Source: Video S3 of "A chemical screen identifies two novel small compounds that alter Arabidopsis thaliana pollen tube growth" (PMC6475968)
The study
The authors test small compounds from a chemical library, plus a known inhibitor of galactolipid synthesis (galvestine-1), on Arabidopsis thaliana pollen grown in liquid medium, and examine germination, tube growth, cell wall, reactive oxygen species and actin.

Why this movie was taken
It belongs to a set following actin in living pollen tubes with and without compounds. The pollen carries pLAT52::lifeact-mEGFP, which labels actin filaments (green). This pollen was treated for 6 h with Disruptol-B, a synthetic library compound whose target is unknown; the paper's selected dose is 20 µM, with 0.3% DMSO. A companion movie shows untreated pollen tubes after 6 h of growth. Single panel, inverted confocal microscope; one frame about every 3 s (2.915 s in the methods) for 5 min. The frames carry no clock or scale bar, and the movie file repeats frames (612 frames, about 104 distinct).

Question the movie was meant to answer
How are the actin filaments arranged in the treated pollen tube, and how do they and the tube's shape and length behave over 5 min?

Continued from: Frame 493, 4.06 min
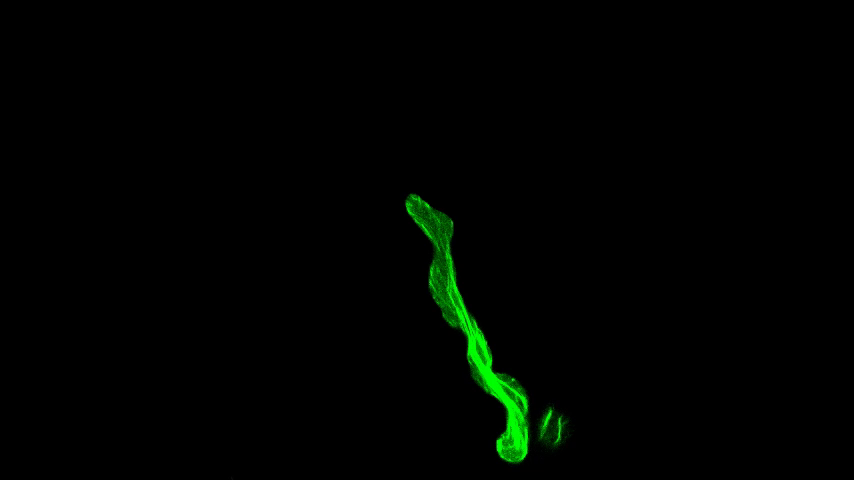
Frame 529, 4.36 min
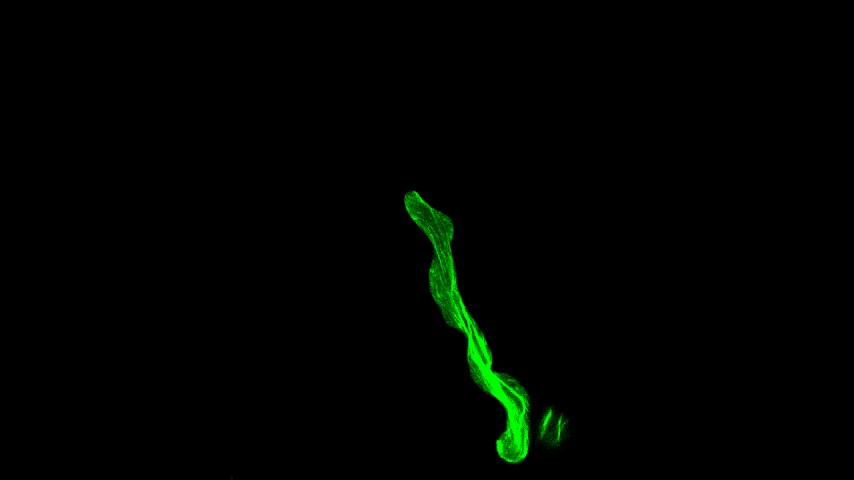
The tube now links its growing finger to the actin behind it with several lengthwise filaments, while growth continues. The flank strand in the finger becomes more continuous by 4.21 min, runs through the neck by 4.26 min and reaches into the bulge by 4.31 min. By 4.36 min it is one of several near-parallel strands there. This stepwise rearward reach could come from filaments joining end to end and sliding in the stream, or from polymerisation; a shift into focus could add to it. Such tracks could supply secretory vesicles to the apex.

Meanwhile the flank cable behind the neck thins and its base splays into separate strands, so it may be donating filaments to the new tracks. Short oblique pieces near the opposite cortex come and go. In the last bend, the loosened strands gather again into one sharply bent cable.

The finger advances about a seventh of its width in 18 s, close to its earlier pace, while the old dome and shank hold still. Relative to its width, that is no slower than the untreated companion tube, which covers about a third of its width per minute. Cortical F-actin marks the apex without a separate fringe; the untreated tube likewise shows a bright cap rather than a distinct fringe, so its absence here says little.

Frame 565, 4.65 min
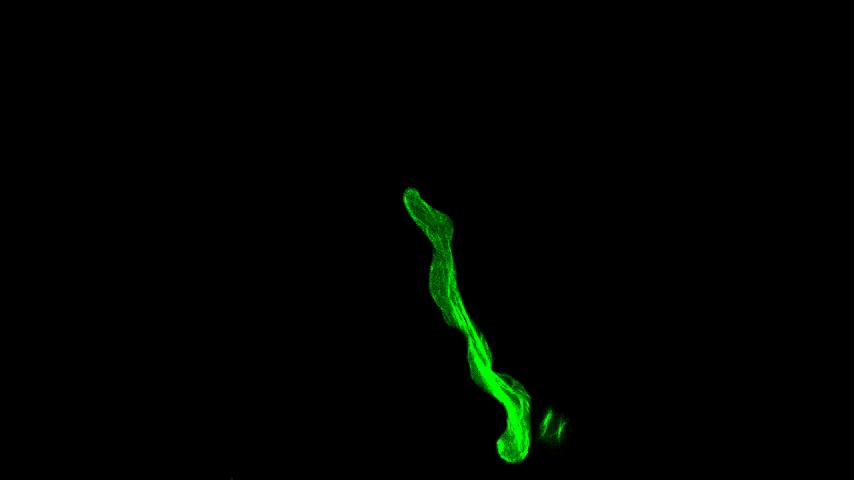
The tube dismantles the new tracks behind its finger while the finger keeps growing. The near-parallel strands in the bulge thin and fragment from about 4.46 min. By 4.65 min most remaining F-actin there lies in a flank cable reaching the neck, with the opposite half nearly smooth. Sideways gathering into that cable plus severing would explain this, though strands may also have left focus.

The sharply bent cable in the last bend is also reworked: it first shifts toward the main bundle and becomes wavy and kinked, then by 4.60-4.65 min splits into several finer strands, some branching toward the outer cortex. Kinking before splitting suggests compression or uneven drag, probably from myosin-driven streaming, followed by unzipping.

The finger advances about an eighth of its width in 17 s while the old dome and shank hold still, much as in the previous 18 s. Cortical F-actin persists around the apex and flanks, without a resolved fringe. Continuous tracks through the bulge are therefore not needed at every moment for growth, perhaps because the flank cable or vesicles already near the tip suffice.

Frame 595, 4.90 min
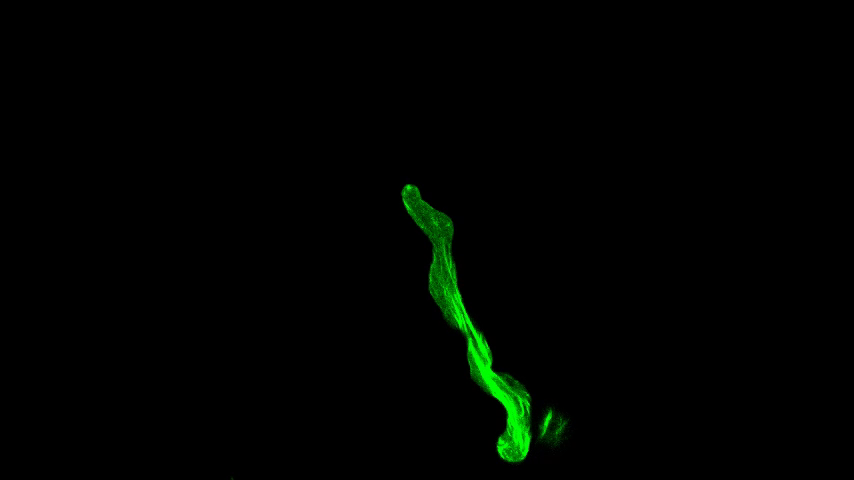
The tube briefly runs a continuous actin track from the bulge into its finger, then breaks it, while the finger keeps growing close to the tube's overall axis. The flank cable separates into finer strands by 4.74 min, and one crosses the neck into the finger by 4.78 min. It splits into several thin strands at 4.82 min, leaving short pieces and specks in the old dome by 4.90 min, while two near-parallel strands persist in the neck. Severing fits this rapid breakup, though loss from focus may contribute. At the bulge's base, bundles fan out toward the opposite flank; in the last bend, the branching strands realign roughly lengthwise.

The finger advances about a sixth of its width in 15 s, most of it by 4.82 min, while the old dome and shank hold still. A slight notch now sets off its rounded end, recording the swing toward the axis that began before 4.06 min. Wall yielding has probably moved sideways within the apex, which could be how this tube acquired its winding, uneven shape. Cortical F-actin still rims the apex without a separate fringe. Growth here is poorly steered, but relative to tube width it is not slower than in the untreated companion tube.

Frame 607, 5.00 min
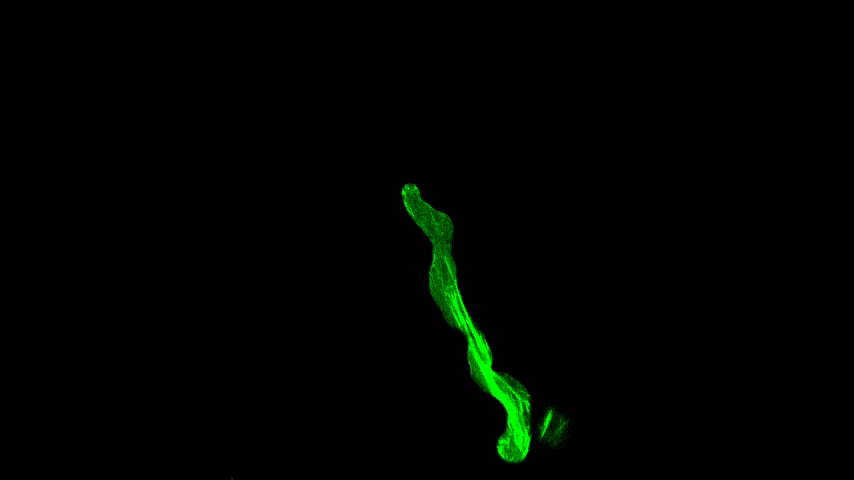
The tube ends the recording still remodelling its actin on a scale of seconds while its tip slows again. In the last bend, loose strands align by 4.95 min into one straight, oblique cable from the main bundle to the outer cortex, and it holds at 5.00 min. Its straightness suggests tension, probably from myosin-driven drag on a crosslinked, anchored bundle. Behind the neck, a strand at the bulge's base curls into a small loop at 4.95 min and is mostly gone by 5.00 min; buckling then severing would fit, or loss from focus. The neck's parallel strands fade together, leaving a shorter flank strand, while a fine filament appears in the old dome.

The finger's advance over these 6 s is barely measurable, and patchy cortical F-actin still rims its apex. Over 5 min, this tube kept dynamic shank cables and restarted growth off-axis in bursts and near-pauses. The untreated companion tube advances more steadily along its axis, with a bright apical cap and fewer, thinner cables. One tube of each is too few to assign these differences to Disruptol-B.

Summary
A pollen tube grows at its tip, where secretion adds membrane and wall material to a soft apex under turgor; actin cables in the shank normally carry the vesicles there. This treated tube began as a winding, unevenly wide cell with a swollen dome, thick lengthwise F-actin bundles in the shank and mostly diffuse lifeact signal near the tip (0.00 min). For the first minute the dome barely moved, yet cables behind the neck gathered, frayed and re-formed within seconds. Cortical F-actin strengthened on one shoulder of the dome, and from about 1.3 min that shoulder pushed outward. Its advance was uneven until about 3 min, then roughly doubled in speed. By 3.56 min it was a narrow finger, clearly the working apex, with a cup of cortical F-actin around a darker core. The finger kept elongating to 5.00 min while the old dome and shank held still, and from about 3.6 min its course swung back toward the tube's axis. Fine tracks repeatedly reached the neck and finger, then broke up. Severing, bundling and myosin-driven drag probably drive this remodelling.

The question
The movie answers partly. F-actin forms thick, mostly lengthwise bundles in the shank, crowded at the pinches, with thinner, unstable strands behind the tip, an apical cortical rim that becomes a cup in the finger, and no separate subapical fringe (0.00, 1.14, 2.28, 3.56, 5.00 min). Bundles persist overall while their strands rearrange over seconds. The older tube keeps its irregular shape, but the tip lengthens by about 1.2 dome widths, off-axis and about four-fifths of it after 2 min (compare 0.00, 2.28, 4.06 and 5.00 min). Growth is therefore not arrested. In its last two minutes the finger covers roughly half its width per minute, against about a third for the untreated companion tube. That tube grows steadily along its axis; it is also wavy, but has no swollen dome, carries fewer, thinner cables and shows a bright apical cap rather than a separate fringe. With one tube of each, one optical section and no scale bar, the movies cannot prove what Disruptol-B caused or give an absolute rate.

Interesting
1. The tube nearly paused, then restarted as a narrower, off-axis finger that advanced in bursts (for example 1.5, 2.6 and 3.1-3.5 min) and near-pauses (2.2-2.5, 2.7-2.9 and 3.6 min). Earlier bulges and necks may record similar cycles. The restart is clear; the history is a guess, and growth oscillations also occur in untreated Arabidopsis tubes (PMC5853864). Longer movies with a pectin stain and tip calcium or ROS reporters could test whether each bulge follows a pause.

2. Cortical F-actin on the future growing shoulder was about a quarter brighter than on the opposite shoulder from roughly 0.6 min, before clear protrusion at 1.3-1.5 min. It might mark, or help choose, the new growth site. Confidence is moderate, because a creep of about 2-3% of the dome's width overlaps that period and focus could contribute. Imaging lifeact with an active-ROP or exocytosis marker, at several depths, would establish the order; brief low-dose latrunculin would test need.

3. The main cable switches flanks along the winding shank, tending to follow the inside of bends, as a taut bundle taking the shortest path would. The tendency is moderate, and the untreated tube's cable does not show it, so tension is a guess. Z-stacks would confirm the route, and recoil after laser cutting, with and without myosin inhibition, would test tension.

